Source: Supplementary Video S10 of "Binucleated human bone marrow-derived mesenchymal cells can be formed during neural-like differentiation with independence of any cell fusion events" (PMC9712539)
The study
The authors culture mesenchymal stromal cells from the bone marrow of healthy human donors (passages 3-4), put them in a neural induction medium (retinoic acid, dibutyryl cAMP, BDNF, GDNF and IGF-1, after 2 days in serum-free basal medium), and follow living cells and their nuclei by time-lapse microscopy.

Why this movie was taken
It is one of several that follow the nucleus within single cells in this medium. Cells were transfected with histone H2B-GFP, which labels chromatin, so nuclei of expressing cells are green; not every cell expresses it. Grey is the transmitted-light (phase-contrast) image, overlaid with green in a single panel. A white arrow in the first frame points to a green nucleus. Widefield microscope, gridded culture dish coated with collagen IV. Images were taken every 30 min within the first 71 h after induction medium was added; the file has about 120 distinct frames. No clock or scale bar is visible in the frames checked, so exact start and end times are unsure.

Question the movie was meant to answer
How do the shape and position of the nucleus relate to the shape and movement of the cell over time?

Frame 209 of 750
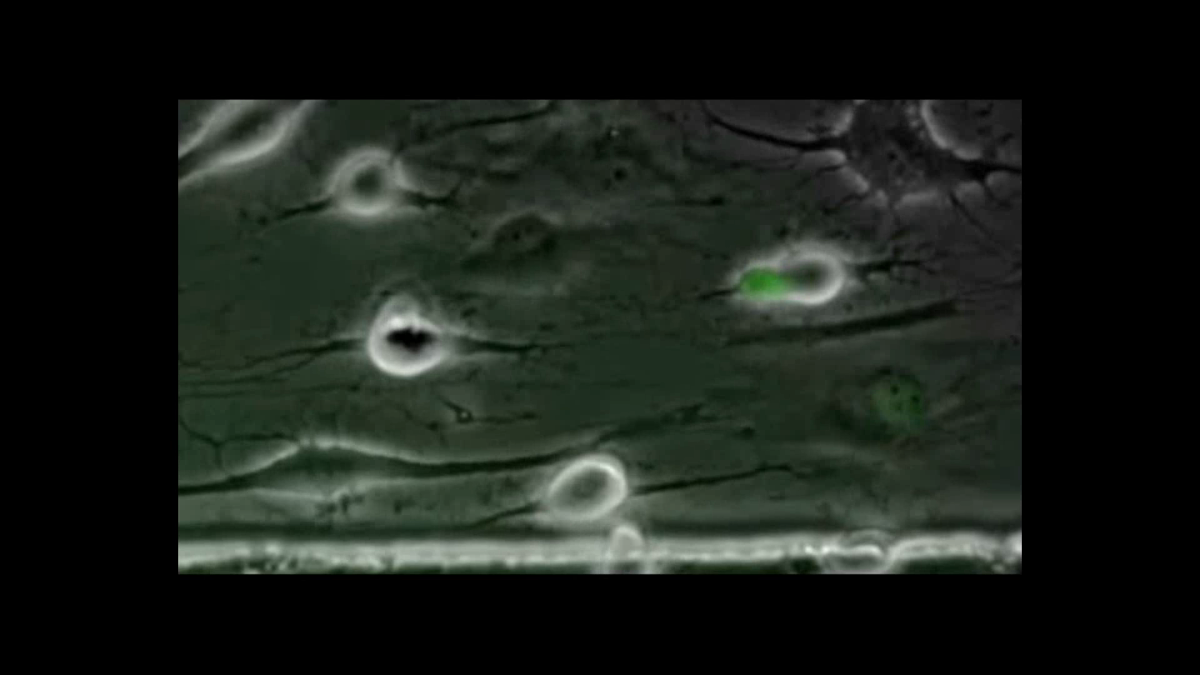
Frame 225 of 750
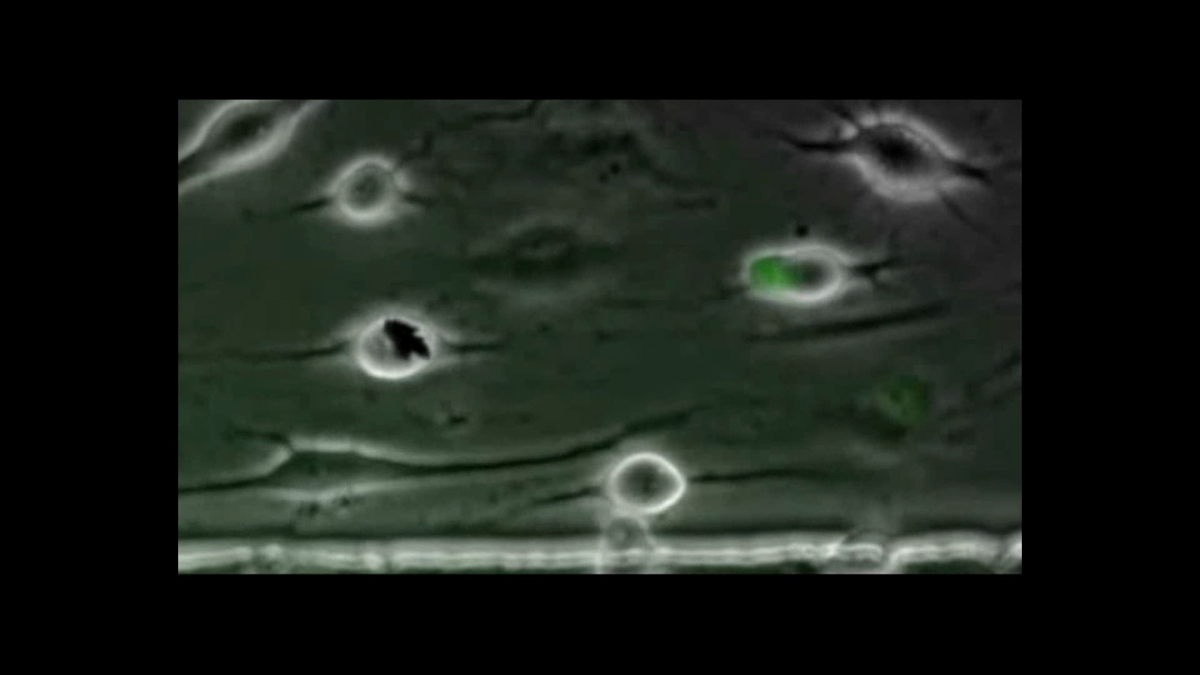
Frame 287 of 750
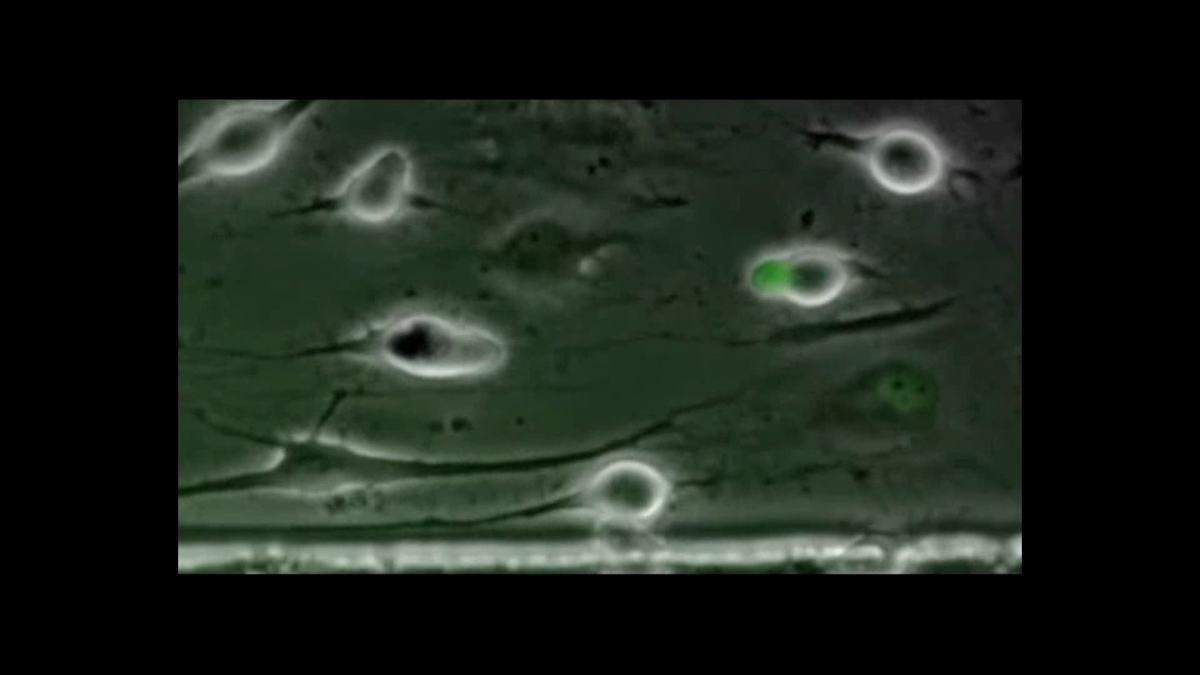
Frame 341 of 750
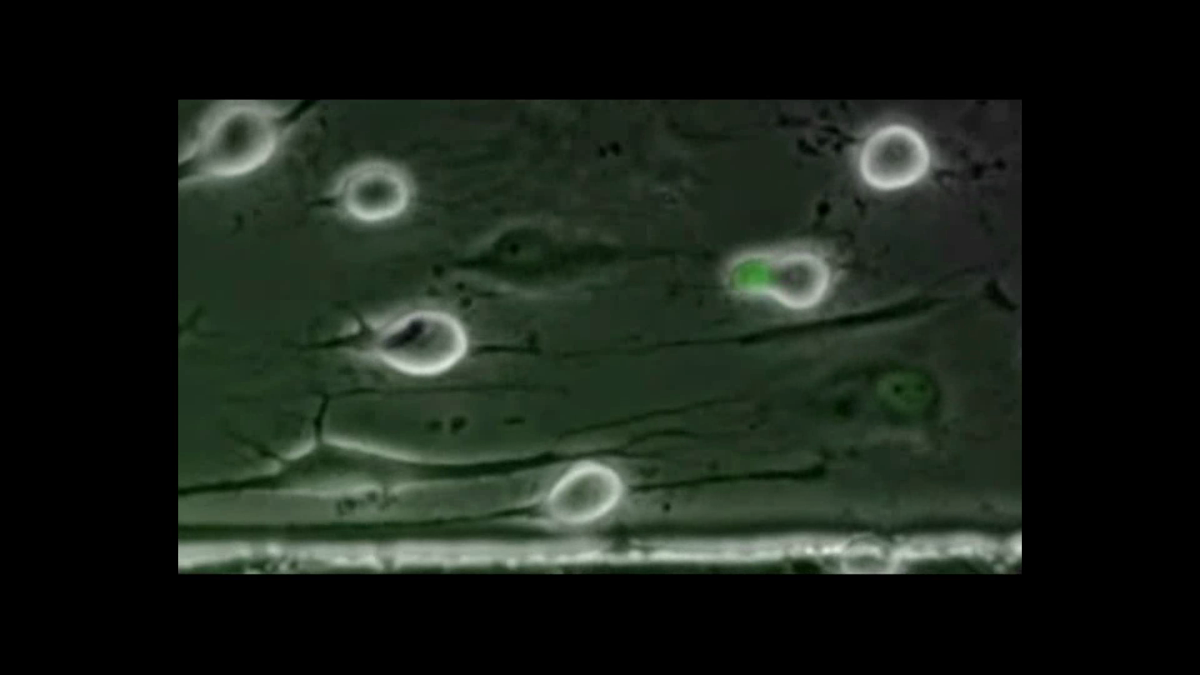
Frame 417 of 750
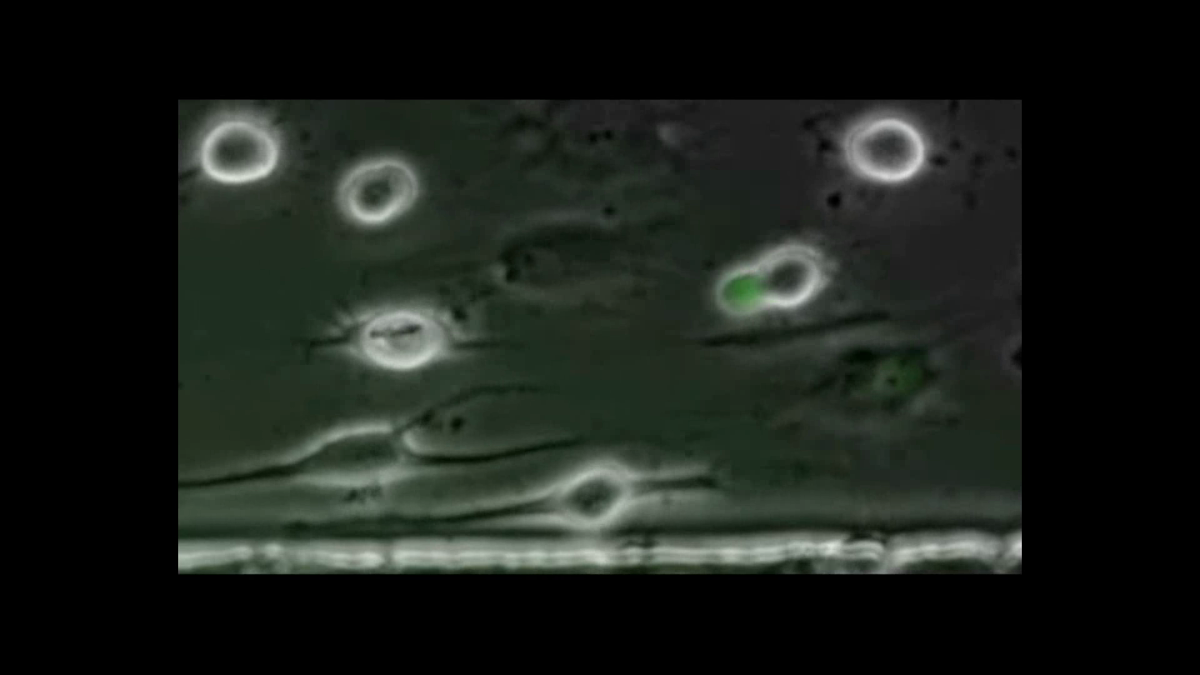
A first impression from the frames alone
Pale lobe and dark inclusion keep to separate compartments while their axis turns repeatedly between persistent arms. Seen: the pale, thin-rimmed lobe points up (209), toward the long arm (257-321), to the lower left then down (449-463), up (525), toward the short arm (599), the opposite way (633), down (663-684), up (725) and obliquely up (749). In the clearer episodes the inclusion stays in the bright-haloed main body, usually away from the lobe, and never enters it. At least one arm remains throughout, usually both. Inference: the cell is split into a pale compartment, possibly the nucleus by analogy with the arrowed cell's nuclear lobe, and a dense cytoplasmic one, and this internal axis reorients without the anchored arms turning. That implies slip between the cell interior and its attachments. The inclusion acts as an accidental orientation marker.

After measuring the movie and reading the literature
Roaming lobe known; dark flake no compass
One rounded human bone-marrow cell keeps pushing out a pale lobe in new directions between arms that hold their line, a behaviour its authors already ascribe to a roaming nucleus, while a dark flake inside stays out of the lobe but does not reliably point away from it.

No label marks DNA in this cell and no treatment or fast imaging exists, so what the lobe is and what moves it are untested here. What follows concerns one cell.

The cell with the dark flake rounds up between two thin arms and for about 34 h repeatedly pushes out a pale lobe. That is plainly seen: up, toward the long right arm, lower left and down, up, down, toward the left arm, right and down, left, then up and to the upper right. The bearing changes by a median of 13 degrees, at most 65, per step. Where visible (left 23 of 34 images, right 27 of 34), the arms hold their line, with a spread of 8 degrees in a limited search window, while the body slides to the right.

The claim about the flake mostly fails. It does stay in the main body. But the lobe is narrower than the flake is long in 33 of 38 images, so it may simply not fit. It is not reliably opposite the lobe. With a hand-set body centre it lies on the far side in 28 of 43 images (p=0.07), owing to a single episode (12 of 12); elsewhere it is 16 of 31. With a centre fitted to the cell rim it is 20 of 40 (p=0.44), and the one good episode drops to 7 of 12. The result depends on the centre, and the fit is crude, so a loose bias is not excluded. The flake also tumbles, its long axis lying 2 to 82 degrees from the lobe. It is no marker of a rigid internal axis.

The likeliest identity of the lobe is the nucleus, by analogy. In S7, two of three labelled cells form such lobes filled by H2B-GFP, Fig 6 shows the same, and in S8 a green nucleus circles a dark body that stays in place. A bleb without a nucleus is not excluded.

The biology is in print. The source paper says protrusions appear, move and disappear, and that nuclear movement makes them. Its Fig 7a shows this very cell, uncommented. The same group's 2024 paper, PMC10848534, states that nuclei change position while cell projections stay put, so the body is not rotating. What is left is a tumbling flake that stays out of the lobe in one cell. It is compatible with the nucleus slipping past the cytoplasm but does not show it. DNA and membrane labels with fast confocal stacks, in cells fed beads small enough to enter the lobe, would test it.

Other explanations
1. One rigid nucleus-plus-flake axis that turns (first reader): about 7%. For: 12/12 opposite in 241-333 with the hand centre. Against: 16/31 elsewhere, 20/40 with the fitted centre, flake axis 2-82 deg from the lobe. A loose bias is not excluded.
2. Anucleate bleb: about 15%. For: no DNA label here. Against: lobes last several 30-min images and resemble GFP-filled lobes.
3. Whole cell body rolls between its arms: about 5%. For: the flake tumbles, the body slides. Against: arm bearings, where visible, stay within SD 8 deg.
4. Flake on the cell, not inside: about 20%, untestable in widefield. Against: carried within the halo throughout. Does not affect the lobe.
5. Artefact or overlap with the neighbour: about 3%. The neighbour touches the outline around 525-641; lobes at 241-333, 655-695 and 717-749 are clear of it.
Rivals 1-3 compete with the best explanation only in part, so the figures need not add to 100.

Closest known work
PMC10848534 (opened; same group, 2024) is nearest: same cells and medium; it says changes in nuclear positioning 'are not attributable to the cell body undergoing rotation or attempted migration' because nuclei 'can change positions, while cell body projections remain in the same cell positions', with labelled DNA. Left as new: only that, in one cell, a dark flake stays out of the lobe while tumbling.
PMC9712539 (source, opened): moving protrusions caused by nuclei; no inclusion.
PMC4807848 (not opened; opening seen): surface stored as bleb-like protrusions in rounded cells; relevant to the bleb rival.
Searches on nuclear rotation with internalised particles returned nothing relevant; they were few.

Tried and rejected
Flake as opposite-pole marker: 28/43 with the hand centre, p=0.07, 20/40 with the fitted centre, p=0.44; rejected as a rule. Flake long axis as compass: 2-82 deg; rejected. First automatic segmentation (25/45 opposite, mean -0.8 px, null fraction 0.59) picked lobe interior or partial streaks in seven faint images; two dropped, five placed by hand. First crops cut the cell, remade. A check returned no output. Lobe tips and hand centres were not blinded; consecutive images are not independent.

